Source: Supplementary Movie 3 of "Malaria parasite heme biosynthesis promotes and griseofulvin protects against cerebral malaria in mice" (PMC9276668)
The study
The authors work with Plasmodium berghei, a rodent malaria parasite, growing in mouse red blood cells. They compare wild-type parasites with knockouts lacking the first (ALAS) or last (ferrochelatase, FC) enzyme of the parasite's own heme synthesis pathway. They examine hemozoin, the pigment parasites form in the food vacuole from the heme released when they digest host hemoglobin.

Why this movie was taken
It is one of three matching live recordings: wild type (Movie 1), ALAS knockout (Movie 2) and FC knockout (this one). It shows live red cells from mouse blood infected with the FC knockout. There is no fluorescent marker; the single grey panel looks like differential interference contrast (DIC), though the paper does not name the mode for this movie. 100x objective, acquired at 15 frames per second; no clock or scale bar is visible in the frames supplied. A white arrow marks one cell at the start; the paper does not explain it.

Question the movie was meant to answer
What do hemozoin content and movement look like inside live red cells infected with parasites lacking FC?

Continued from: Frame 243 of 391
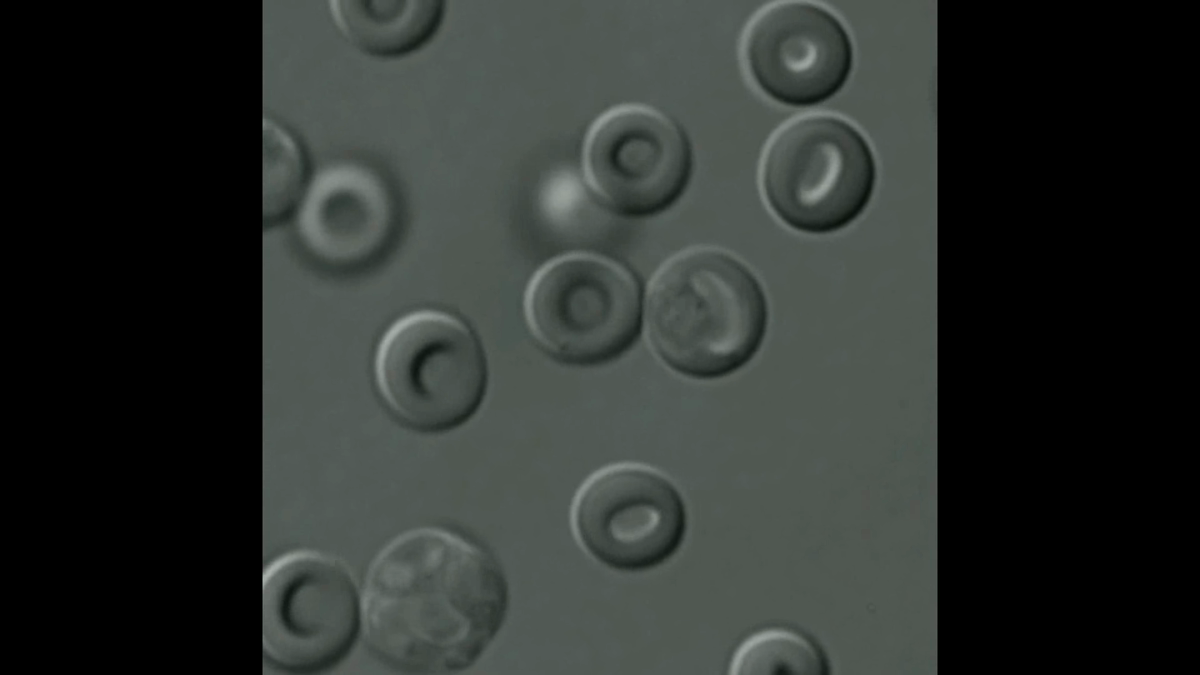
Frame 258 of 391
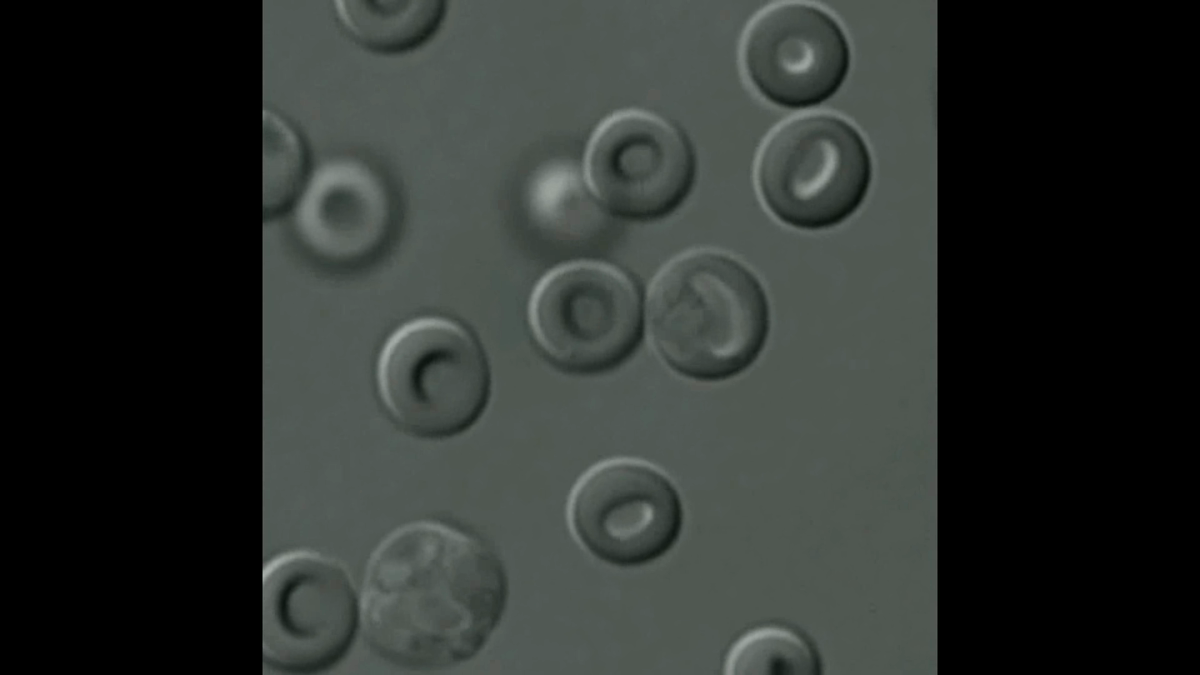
The FC-knockout parasite shows only modest rearrangement of its probable hemozoin over about 0.6 seconds. A dark patch stays beside the upper inner edge of the curved zone throughout, changing slightly in shape, while the fine mottling around it shifts and softens into a few faint, angular outlines. Persistence at the site where dark grains have gathered before strengthens the idea of a lingering crystal-bearing vesicle, although a fold or internal boundary of the parasite could contribute to contrast that changes this little. The finer grains probably keep jostling, and tilt of the arrowed cell may add to their fading; the mottled cell hardly changes, so a field-wide loss of focus explains it poorly.

The touching red cell's marginal speck fades to a barely visible mark as the cell drifts slightly, and its dimple stays central. Slight rolling of a membrane pit or attached particle still fits, and nothing here shows mobile pigment in that cell.

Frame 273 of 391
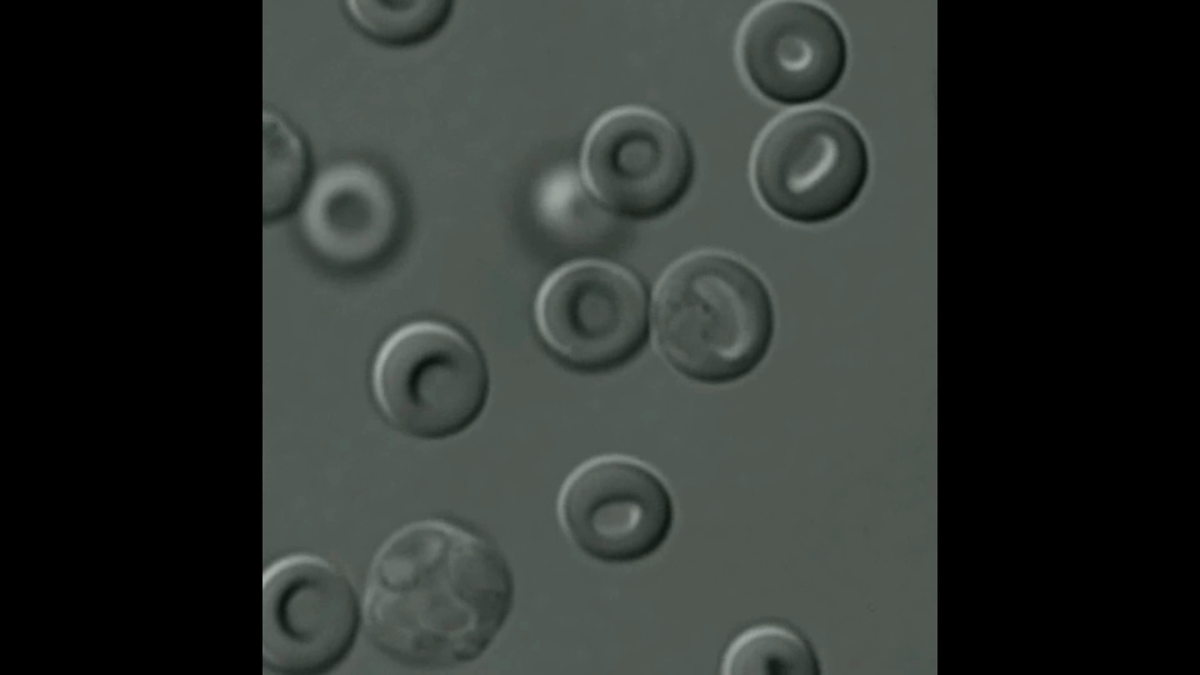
The FC-knockout parasite condenses its visible probable hemozoin into a sharper grain within about 0.6 seconds. Within the first quarter-second the dark patch beside the upper inner edge of the curved zone gives way to a compact dark grain slightly farther along that edge. A second, fainter dark spot then shows still farther along the same edge, and finer specks appear toward the touching red cell. The curved zone hardly changes, so a fixed fold explains the patch less well; crystals turning or moving in depth within a vesicle remain likelier. The mottled cell's detail changes little, so focus alone explains this poorly, but the sharper grains still do not indicate new pigment, which could not form this fast.

The partly visible cell at the edge of the field, beside the blurred red cell, shows a cluster of dark specks within the dark patch it has carried since the first frame. It may be a second infected cell or a leukocyte, but too little of it is visible to identify the specks as hemozoin or judge their motion.

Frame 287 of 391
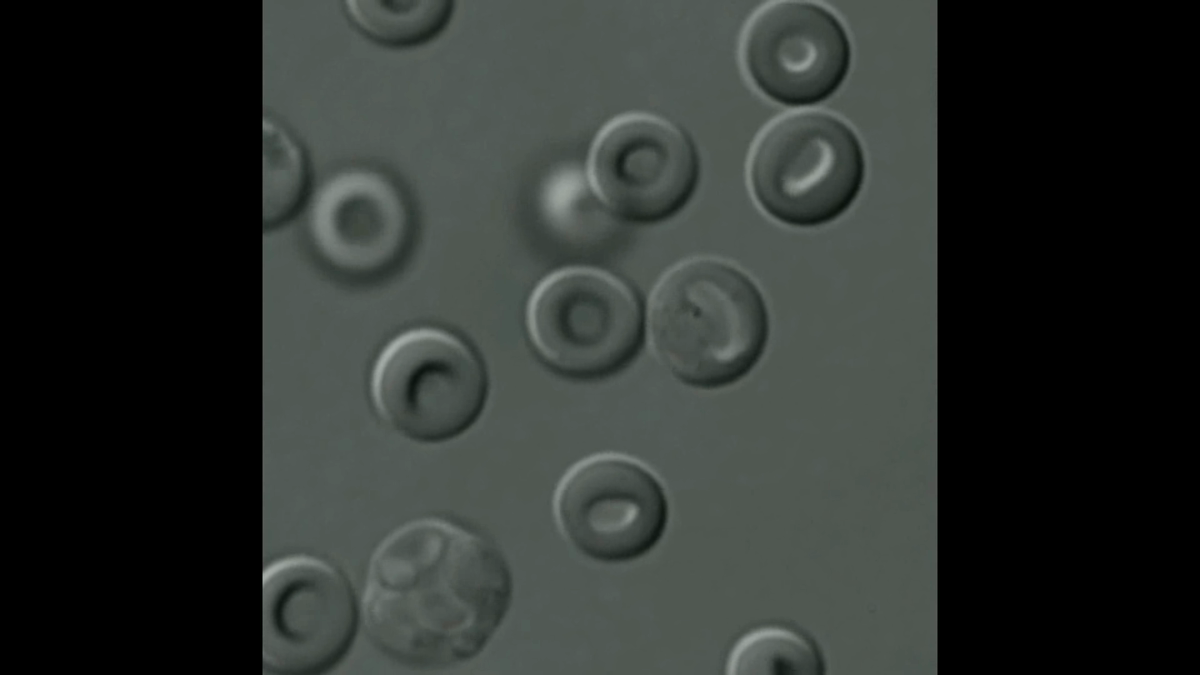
The FC-knockout parasite keeps its most visible probable hemozoin as one compact dark grain beside the upper inner edge of the curved zone. The grain is there from the start and grows roughly 40% stronger in contrast over about 0.6 seconds without moving, while specks spread across the granular region rearrange and fade; a second, fainter grain farther along the same edge stays in view almost to the end. The cell drifts slightly with its touching neighbour, but the main grain keeps its place relative to the curved zone, so it seems loosely held, probably within a crystal-bearing vesicle, while finer crystals elsewhere move or turn out of view. Several crystals overlapping, or one turned to give stronger contrast, would look the same. The mottled cell stays about as sharp as before, so a focus change is a weak explanation.

The touching red cell keeps an even dimple and only a faint mark at its margin, with no sign of mobile pigment.

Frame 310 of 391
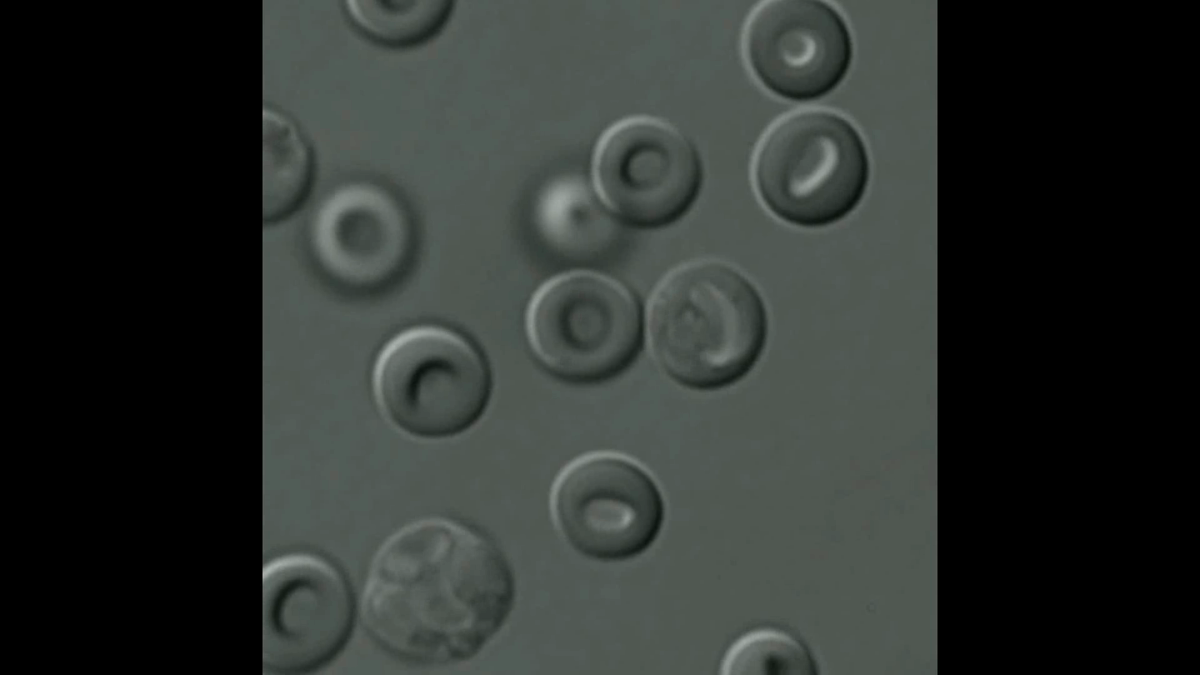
The FC-knockout parasite abruptly loses its compact pigment grain. Over about 0.9 seconds, the probable hemozoin grain holds its site beside the curved zone for the first two-thirds of a second, joined by a smaller dark partner so that the two read as a short streak. Its contrast then halves in about a tenth of a second, leaving small angular outlines within the granular region. A crystal that turns, or crystals that separate or move in depth, inside a small vesicle would produce so sudden a change. The curved zone remains sharp, so the host cell tilting is a weaker explanation, and dissolution would be far too slow.

The mottled cell keeps dark, irregular granules along its lower margin; they may be pigment, but its identity stays open. The partly visible cell at the field edge again shows dark specks on a granular interior, which allows a second infected cell but would also fit a leukocyte. The out-of-focus cell behind the upper red cell gains a dark central spot while the cells around it stay in focus, so its dimple is probably coming into view as it settles.

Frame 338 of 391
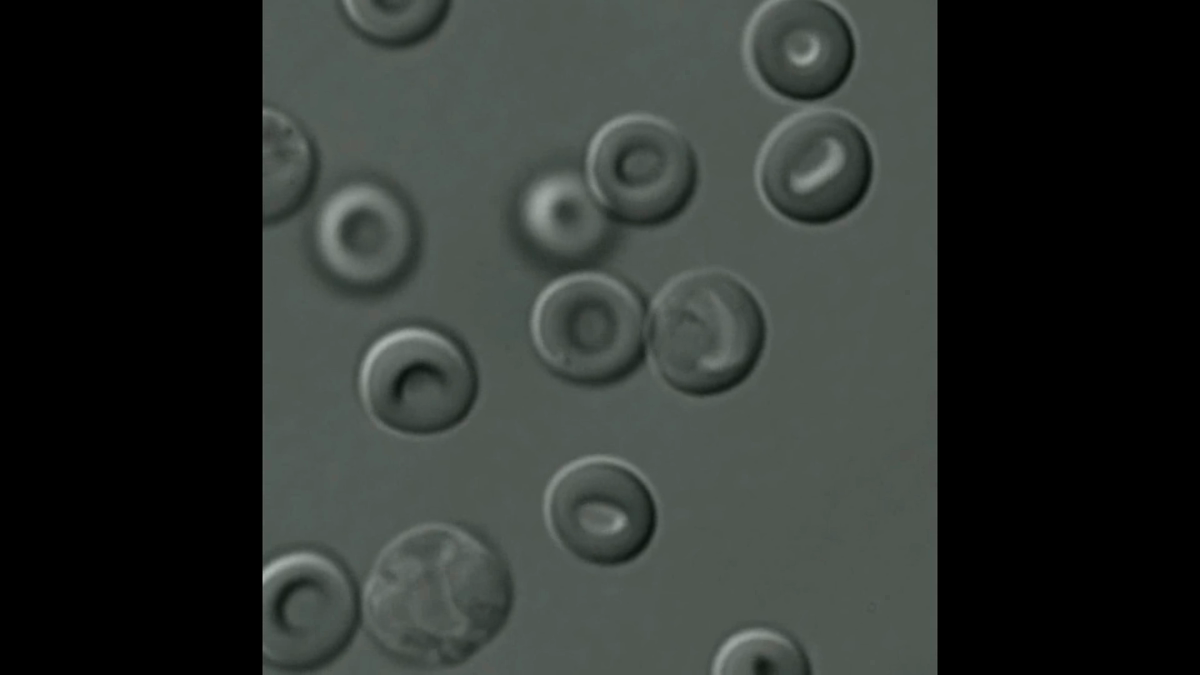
The FC-knockout parasite keeps its probable hemozoin mobile over about 1.1 seconds. The small angular outlines give way to forked dark marks beside the curved zone, weaker than the earlier compact grain, which regroup for roughly half a second and then merge into one short dark mark near the same edge with faint mottling around it. The curved zone also softens by the end, and the cell's margin now overlaps the touching red cell slightly, so the host cell has probably shifted or tilted. That makes the late fading weaker evidence of crystal movement than the earlier regrouping.

The touching red cell's speck returns about halfway through, just inside its far margin, and stays there while the dimple barely changes. Its repeated return to one site still favours a fixed pit or attached particle over free pigment, though a small parasite remains possible.

The partly visible cell at the field edge drifts further into view and holds several dark grains throughout, near a pale internal line. Their slight shift goes with the cell's drift, so it does not show pigment moving inside it, and the cell could be infected or a leukocyte.

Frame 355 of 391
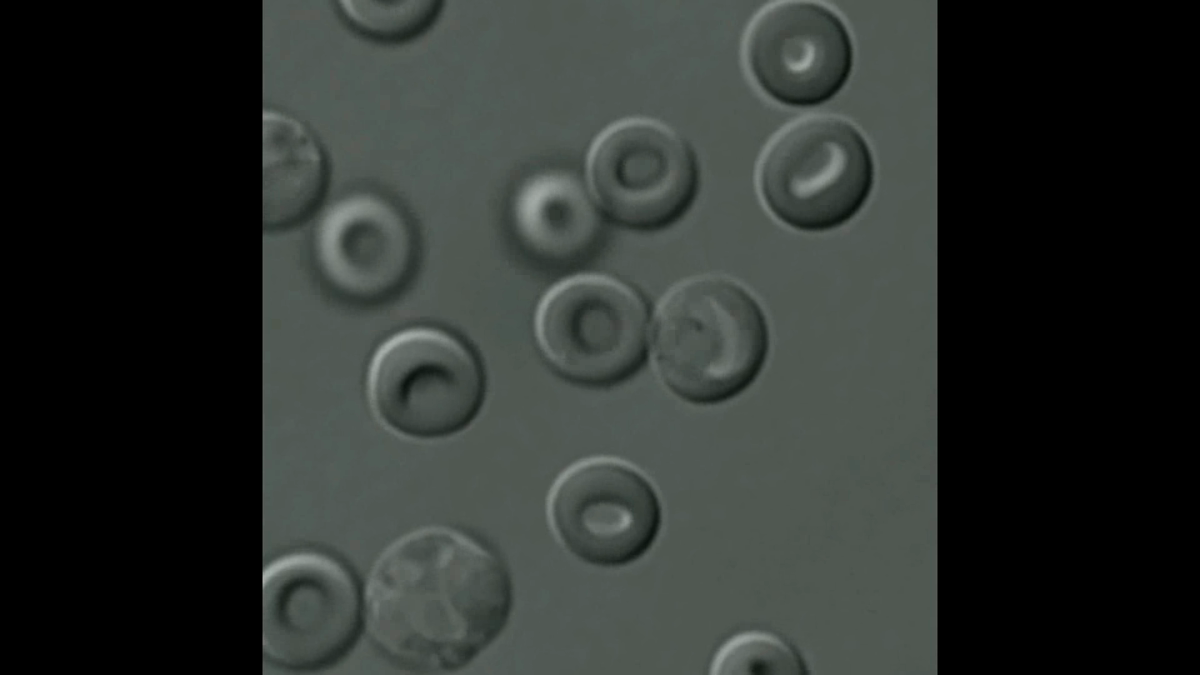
The FC-knockout parasite changes little over about 0.7 seconds: its probable hemozoin stays mobile but covers little distance. The short dark mark beside the upper inner edge of the curved zone varies in shape and shrinks to a small, darker compact speck, while finer specks become visible in the granular region toward the touching red cell. The curved zone keeps its shape, so crystals turning or jostling within a vesicle at this recurring site remain the likeliest cause.

The partly visible cell at the field edge drifts further into view, toward the blurred red cell, and shows more of its interior: dark grains lie on one side of a pale line, with smoother material on the other. The grains keep much the same arrangement as the cell moves, so they give no clear sign of free movement, and a pigment-bearing parasite or a leukocyte would both fit.

The touching red cell's marginal speck fades without leaving its site, again more like a surface feature than free pigment.

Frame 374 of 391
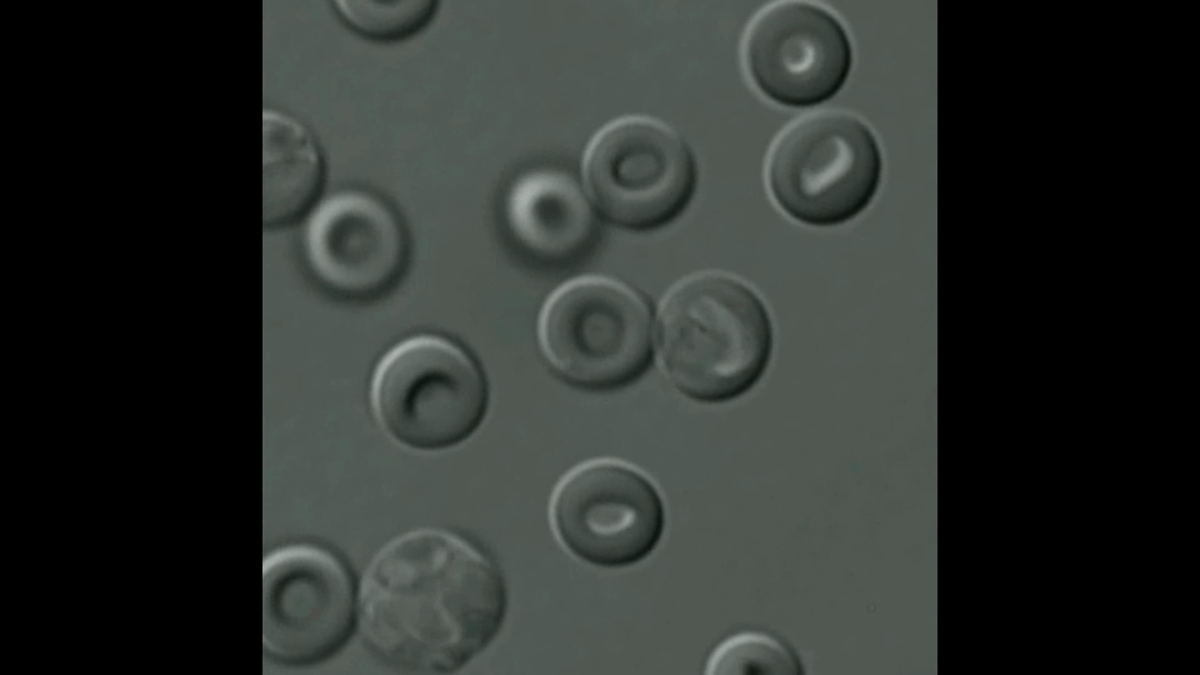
The FC-knockout parasite keeps its probable hemozoin moving, but only over short distances, for about 0.8 seconds. The compact speck beside the upper inner edge of the curved zone stays dark at its site, lengthening into a short mark by the end, while one or two other grains appear briefly in the granular region toward the touching red cell and change arrangement. A held group beside the zone with looser grains elsewhere still fits crystals jostling or turning within separate vesicles. The upper end of the curved zone broadens and leans over the granular region, as if the host cell had tilted or flexed, so part of the mark's change in shape may come from that.

The cell at the field edge shifts back only slightly, with its dark grains still near its upper side in much the same arrangement, so it shows no clear internal motion. Apparently uninfected cells drift in different directions yet keep smooth interiors. The touching red cell's marginal mark returns faintly at its usual site, still more consistent with a surface feature than with free pigment.

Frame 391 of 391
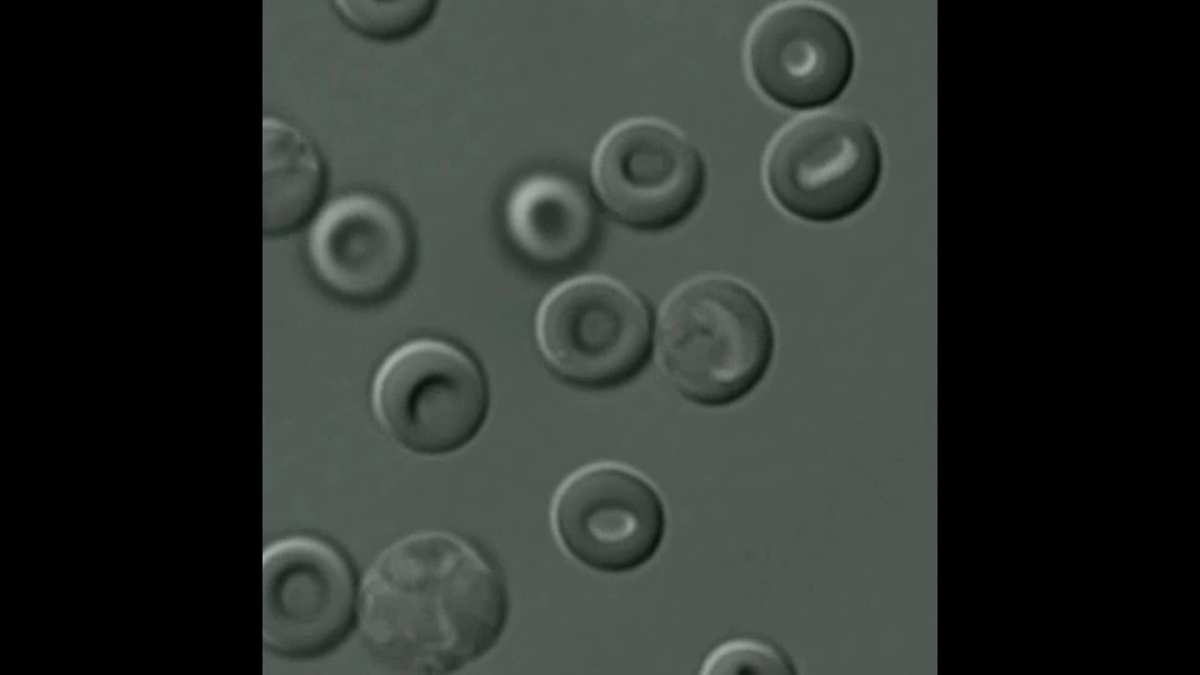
The FC-knockout parasite is still rearranging its probable hemozoin as the movie ends. Over about 0.7 seconds, a dark mark in the granular region toward the touching red cell strengthens and joins the short mark held beside the curved zone, so that irregular dark grains span the middle of the granular region. The curved zone and the mottled cell change little in sharpness, so a focus gain explains this poorly; the host cell's overlap with its neighbour lessens slightly, and a small tilt could contribute.

Across roughly 16 seconds, the grains repeatedly regrouped without net direction and stayed beside the curved zone, which fits crystals jostling in food-vacuole fluid or small vesicles. This parasite therefore probably still forms mobile hemozoin without FC, presumably using heme from digested hemoglobin. Whether it makes less than normal needs the stage-matched wild type.

The touching red cell's mark stays at its usual margin, still without sign of free pigment.

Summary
From other work, blood-stage parasites digest host hemoglobin in acidic vacuoles and crystallise the released heme as hemozoin. FC normally completes the parasite's own heme synthesis; without it, hemoglobin remains a heme source, and FC-knockout P. berghei is known to put hemoglobin heme into hemozoin (PMC3731253). Here, one arrowed red cell most likely houses a growing FC-knockout parasite: a granular body with fine dark grains, probably hemozoin, beside a smooth curved zone, perhaps the displaced dimple. The movie lasts about 16 s, because the file repeats two of every five frames. The grains were scattered at the start, formed a broken streak by about 3.5–4 s, regrouped near 5 s and spread by 6.7 s. From about 9 to 12 s one dark grain held a single site beside the curved zone, darkening to a peak, then lost half its contrast in about a tenth of a second. Weaker forked marks followed, and a dark mark at the same site spread into irregular grains by the end. Crystals probably jostle thermally inside a vacuole or small vesicles; no grain was seen crossing the curved zone, although a faint speck sometimes lay on its host-cell side. Some fading was probably cell tilt. Apparently uninfected neighbours drifted and tilted but showed no comparable grain rearrangement.

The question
The movie answers partly. Living FC-knockout parasites can probably contain hemozoin that moves. After one second the fine pattern in the granular region kept a correlation of only about 0.45 with itself, against about 0.85 in apparently uninfected cells and 0.7 in the curved zone. The arrowed wild-type parasite in the matching movie also rearranges (about 0.6 after one second), so movement is not lost without FC. Content looks low: dark material covered about 3–4% of the examined area with about four grains at a time, against about 21% and twelve much darker grains in the wild type; the arrowed ALAS-knockout cell resembles the FC knockout (about 4%, five grains). This fits reduced visible hemozoin in both knockouts, but each movie offers one arrowed cell, stage and focus are not matched, and without a pigment-specific signal the grains' identity is inferred. Many stage-matched cells would be needed.

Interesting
Probable pigment repeatedly occupied one site beside the upper inner edge of the curved zone (frames 100, 126, and almost continuously from 223). A pigment vesicle may linger there; P. berghei is known to keep small digestive vesicles that fuse only late (PMC7368307). The edge of the curved zone could add dark contrast. Confidence is high for the site, low for the vesicle. Particle tracking under polarised light, with a vacuole-membrane marker, would test it.

The touching red cell carried a mark near its far margin that came and went, once with a notch, and seemed to stay fixed to the cell (clear in frames 213–243). It could be a membrane pit, an attached particle or a small parasite. Confidence that it is one structure is moderate. A DNA dye with a membrane stain, or correlative electron microscopy, would separate these.

Two blurred red cells sharpened progressively while their neighbours stayed in focus (frames 1–391 and 145–391), so they were probably settling toward the plane of the others. Confidence is moderate. Free cells are therefore still moving in depth, and the arrowed cell may too, which is a reason to read single fadings of its grains cautiously. A focal stack at each time point would test this.

